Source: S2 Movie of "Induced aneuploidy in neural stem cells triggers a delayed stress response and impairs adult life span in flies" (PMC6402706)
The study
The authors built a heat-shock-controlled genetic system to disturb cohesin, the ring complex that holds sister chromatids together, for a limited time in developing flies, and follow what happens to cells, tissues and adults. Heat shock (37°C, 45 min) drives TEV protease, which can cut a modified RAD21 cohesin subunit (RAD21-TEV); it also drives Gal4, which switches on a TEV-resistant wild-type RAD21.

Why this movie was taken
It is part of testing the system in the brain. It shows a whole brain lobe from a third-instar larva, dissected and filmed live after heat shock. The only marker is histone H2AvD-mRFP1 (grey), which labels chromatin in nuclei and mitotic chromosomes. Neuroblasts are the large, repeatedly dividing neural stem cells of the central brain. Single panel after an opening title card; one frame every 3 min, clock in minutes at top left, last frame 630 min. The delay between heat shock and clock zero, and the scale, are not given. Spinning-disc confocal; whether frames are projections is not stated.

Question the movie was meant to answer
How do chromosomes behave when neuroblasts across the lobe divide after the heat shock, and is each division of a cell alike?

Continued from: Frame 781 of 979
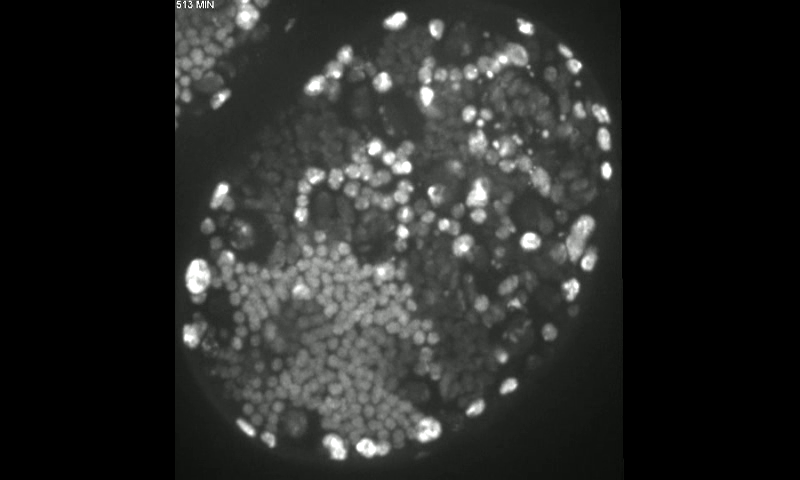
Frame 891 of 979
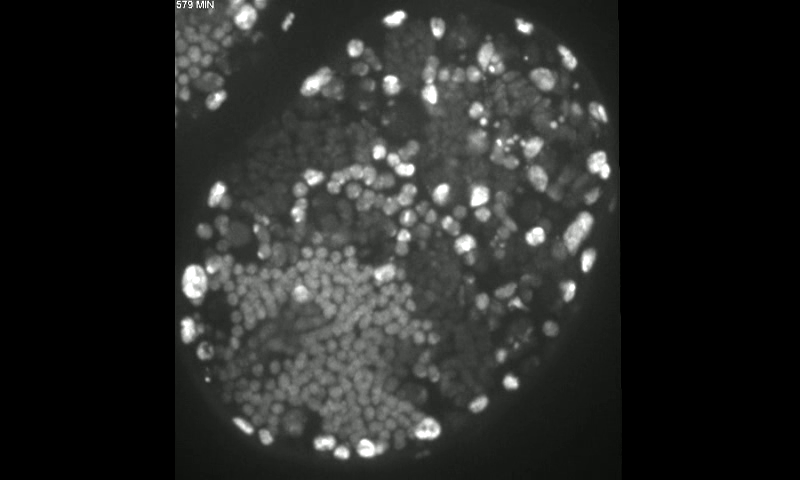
Two more neuroblasts divide with compact figures. The lateral cell loses its nuclear outline at about 516 min, gathers its H2AvD-mRFP1 chromatin into a plate at 525–528 min and separates it at 531 min, when arms still stretch between the sets. By 534 min the two masses lie far apart, and by 540 min one is a large neuroblast nucleus and the other a small, bright daughter. Plate and clean parting, about 18 min after entry, fit restored cohesion in this cell, which was scattered in its first mitosis. The trailing arms could be ordinary early anaphase. A medial cell, in its fourth filmed mitosis, condenses at 546 min, holds a compact, lumpy group at 549–558 min and exits at 561 min, again after about 15 min. Its division intervals have lengthened from about 100 to about 150 min.

The lower medial group differs: the same bright pieces stay within one rounded nucleus from 513 to 579 min. A neuroblast mitosis would have changed or ended by then, so clumped chromatin in an interphase nucleus, or a dead cell, is more likely.

Textured nuclei on the medial side shift and change shape around persistent bright points, as motile phagocytic glia might, but no engulfment is visible.

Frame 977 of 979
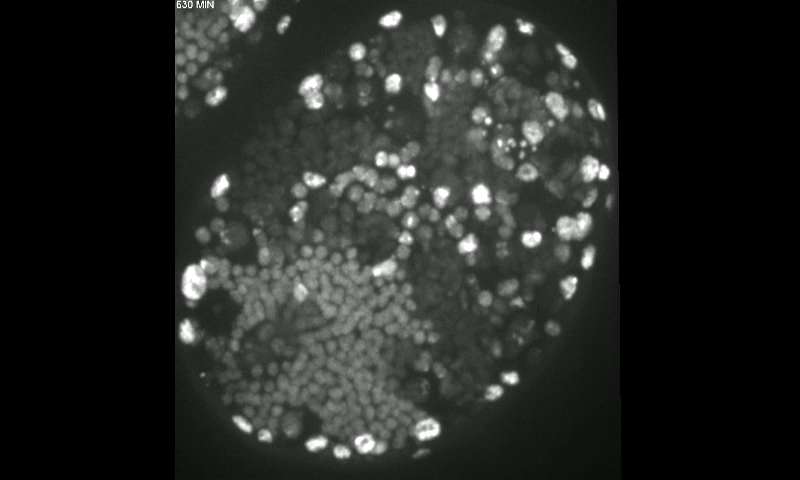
No followed neuroblast holds scattered chromatids at the end, but the cells are still cycling. The lower medial cell, dim and round at 579 min, has a bright H2AvD-mRFP1 patch at its nuclear edge that becomes a lumpy thread by 627–630 min. The nucleus keeps its outline, so this is at most early prophase, or a heterochromatin focus. Near the very bright lateral body, a small compact mass appears in a dark space at 627 min and is larger and dimmer at 630 min, probably a neuroblast just out of mitosis. A dim upper medial nucleus is grainy throughout and shows no entry.

The lower medial group of bright pieces still sits in its rounded nucleus at 630 min, about two hours after 513 min. That is far longer than even the 25–45 min scattered mitoses, so it is not a delayed division. Textured nuclei, probably glial, still change shape near persistent bright points.

Across the movie, divisions of one cell were not alike. Six neuroblasts followed through three mitoses scattered their chromatids in the first and formed compact figures in the later ones, with quicker exits. This fits TEV-resistant RAD21 restoring cohesion, but not necessarily the karyotype, and neither was measured here.

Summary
Cohesin holds sister chromatids together until both attach to opposite spindle poles. After heat shock, TEV can cut RAD21-TEV, and the later-arriving resistant RAD21 can restore cohesion only once a cell replicates its DNA again.

Neuroblasts, identified by large dim nuclei and repeated mitosis, followed this pattern. Six could be followed through at least three mitoses. In the first (between 96 and 186 min), H2AvD-mRFP1 chromatin lay in separate pieces for most of about 18–45 min, then gathered into two groups as the cell left mitosis. In the second (219–303 min), chromosomes formed a plate, column or rosette and the cell left within about 9–15 min, close to the 6–8 min to anaphase of unperturbed neuroblasts (PMC4660207, PMC4660220). Third mitoses (396–534 min) were again compact but mostly a little slower, about 12–21 min. A seventh cell, in interphase until about 219 min, scattered its chromatids in a late first filmed mitosis. Most packed small nuclei stayed interphase-like. Bright fragments became more numerous medially from about 273 min, perhaps from dying cells.

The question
Largely answered. Divisions of one cell were not alike: chromatids were scattered and mitosis long in the first, compact and short in the next. The lower medial cell shows this best. It was scattered at 99–123 min, had a plate at 222–225 min with two clean sets at 231 min, and another plate at 450–459 min (frames 171, 297, 421 and 781). The upper and lateral cells repeat it (frames 171, 421, 547, 781 and 891). This fits cohesion being lost and then restored. A companion movie of one neuroblast from the same study shows the same order: scattered pieces at about 111–159 min, then a plate at 330–333 min and anaphase at 336 min.

Neuroblasts were not synchronous. Paired sisters, chromosome number and RAD21 were not resolved, and there is no control lobe. The movie therefore cannot show aneuploidy or prove that rescue caused the change.

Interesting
1. Cycles lengthened. In the six neuroblasts, first to second exit took about 100–145 min, and second to third about 125–230 min, against about 1.5 h in other work (PMC3832664). Aneuploid fly neuroblasts have a longer G1 (PMC4660207), but culture or light could also slow them. Confidence is high for the lengthening, low for the cause. Time the cycles against heat-shocked lobes without cleavable RAD21, using a cell-cycle reporter.

2. Bright chromatin points collected near textured, shape-changing nuclei in the medial half, notably from about 420 min. Phagocytic glia may be clearing dead cells. In other aneuploid mutants neuroblasts rarely die by apoptosis but optic-lobe cells do (PMC4660207), so progeny or optic-lobe cells are likelier sources. Confidence is moderate for debris, low for its origin. Add membrane-labelled glia and a caspase reporter, then block engulfment with Draper RNAi.

3. The packed small nuclei kept a smooth, uniform look for nine hours, although they may have received TEV too. Non-dividing cells may tolerate cohesin loss without gross chromatin change, yet RAD21 cleavage in postmitotic neurons is lethal (PMC2258333), so damage may be functional and invisible here. Confidence is low, because cleavage there is unknown and the resolution is limited. Stain for RAD21 and neuronal markers, then measure transcription.

